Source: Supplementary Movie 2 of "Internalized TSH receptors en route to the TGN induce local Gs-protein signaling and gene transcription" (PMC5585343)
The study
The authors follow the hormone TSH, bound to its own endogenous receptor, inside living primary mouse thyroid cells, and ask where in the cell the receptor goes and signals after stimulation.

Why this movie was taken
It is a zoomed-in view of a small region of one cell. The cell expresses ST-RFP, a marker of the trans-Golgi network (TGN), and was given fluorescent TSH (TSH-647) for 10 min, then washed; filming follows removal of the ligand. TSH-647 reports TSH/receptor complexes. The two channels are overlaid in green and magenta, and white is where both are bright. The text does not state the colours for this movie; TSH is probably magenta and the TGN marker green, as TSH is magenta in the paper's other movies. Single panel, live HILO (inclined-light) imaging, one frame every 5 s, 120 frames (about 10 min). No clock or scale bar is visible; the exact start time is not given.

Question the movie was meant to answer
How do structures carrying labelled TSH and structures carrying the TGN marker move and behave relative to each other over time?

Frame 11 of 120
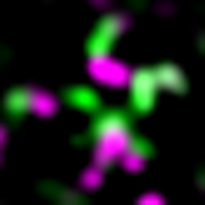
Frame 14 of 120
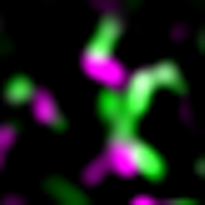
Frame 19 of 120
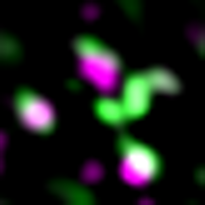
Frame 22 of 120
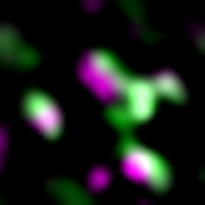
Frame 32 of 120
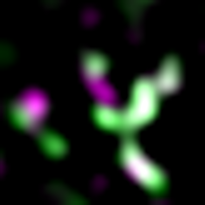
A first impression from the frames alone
One carrier with two TGN partners: the cap becomes TSH-positive while the central element stays TSH-poor. Seen: the upper TGN tubule starts with almost no TSH, carries overlap at its contact end by frames 14-18, and forms a clearly double-positive cap by frame 28. The central element touches the other end of the same carrier through frames 32-42 but stays visibly richer in ST-RFP. The bridging carrier dims meanwhile. Inference: contact alone does not set TSH uptake. The carrier may have a fusion-competent end, or the two TGN pieces may differ in tethers or SNAREs. The cap is a cleaner test of transfer than the larger element, which already had weak TSH. Contact times differ, and carrier membrane lying over the cap could mimic gain.

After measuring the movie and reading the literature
All three Golgi pieces near carrier gain hormone
In one event in one cell, a hormone-carrying vesicle seemed to give hormone to only one of the Golgi pieces it touched, but all three pieces measured became hormone-positive and the large central one ended with the most, so no piece is shown to refuse hormone.

After endocytosis, TSH on its receptor travels to the trans-Golgi network, and the authors use this movie to show TSH vesicles fusing with ST-RFP structures. The first reader saw one TSH carrier bridging an outer TGN cap and a central element, with the cap filling and the central element staying poor, and inferred selective acceptance. The evidence is one event in one cell; 3D, tether labelling and raw intensities, which the inference needs, are unavailable.

The movie is an enlargement of a small window in Movie 1, which I measured directly. The first half holds. The cap's TSH/ST-RFP ratio rises from about 0.3 to 0.7-0.9. It rises even in the part of the cap more than 3 pixels from TSH-only signal, 0.26 to 0.74, with TSH doubling from 51 to 105. Most of that comes around frames 20-31, while the carrier dims. The earlier jump at frames 12-13 is probably overlap. Against a simple net gain, wide-disc TSH ends where it began and ST-RFP falls.

The second half fails as written, because two central pieces were merged. The large column gains TSH throughout and ends with twice the cap's (219 against 107). Its ratio exceeds the cap's in 9 of 10 frames, but 66% of its core ST-RFP pixels are saturated, so TSH itself is the safer number. It touches the carrier early, not in frames 32-41. The small lobe does touch then, in 8 of 10 frames, and stays below the cap's ratio in 10 of 10. Its core TSH equals the cap's, but away from the carrier it is lower (78-86 against 92-105). So pieces do end up unequal. Yet the lobe also rose, from 0.18 to about 0.5, and was in contact in 13 of 19 scored frames against 40 of 40 for the cap. This gives no evidence that it accepts less per contact.

All 3 of 3 pieces therefore filled. The best reading is ordinary progressive delivery, as TGN elements across the cell also gain (0.58 to 0.81 by frame 43). The column may be fed by the lower TSH structure joined to it in frames 25-32. Fusion itself, and the cause of the lobe's lower ratio, are untested.

Delivery is the paper's own result; a referee raised marker segregation and the authors cited retromer. Published golgins could give selectivity, but nothing here requires it. No other movie offers an independent test, and tracks elsewhere were uninformative.

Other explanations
1. Carrier only lying over the cap, no uptake (8%). For: wide-disc TSH peaks then returns to start; fitted spill 0.5-0.8 of cap TSH in f9-25 (rough fit); a passing TSH spot whitens the cap for one frame (f45). Against: far-part TSH doubles, 51 to 105. Overlap in z with an invisible TSH layer cannot be excluded.
2. Ratio rise wholly from ST-RFP loss or tubule shortening (7%). For: segmented cap ST-RFP 9225 to 4212 (f1, f29) with TSH 3396 to 4083; no clear net gain in segmented or wide-disc TSH. Against: core and far-part TSH double; segment area also changed.
3. Acceptance differing between pieces, by carrier end, tether or SNARE (5%). For: lobe below cap in 10/10 frames. Against: the column, the named non-accepting element, gained most; contact times and sources differ.
4. Cap fed from its far tip, where weak magenta appears in f11-16, 5%: far part is only 0.31-0.36 then.

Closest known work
Nearest: PMC5585343 (source; opened). Same region and process, TSH delivery to ST-RFP structures. Left over: only that three neighbouring pieces end at different ratios, one event, cause untested.
PMC2714578 (opened): live CI-MPR carriers associate with Rab6IP1-positive TGN processes; a proposed TGN tether. Different cargo; no two-acceptor comparison.
PMC5267433 (opened): golgins capture carriers by distinct motifs; relocated golgins, not acceptor choice in place.
PMC7689464 (opened): shared and specific vesicle content for golgin-97 and GCC88.
PMC7997971 (opened): sorting zones on one plant TGN; export, not entry.
PMC7093645 and PMC9988951: reviews, seen in search only.

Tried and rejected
Deblending with grid point sources: residual 0.2-0.34, too flexible for a transfer figure. 98 TGN tracks elsewhere in Movie 1: contact fraction against ratio change rho 0.01, p 0.94; only 7 started TSH-poor (3 high contact) and there was no positive control, so it neither supports nor refutes contact-driven uptake. Per-contact uptake rates: not firm, lobe scored in 19 of 41 frames. My earlier view that cap and lobe hold equal TSH holds only for the core and was narrowed after a check.

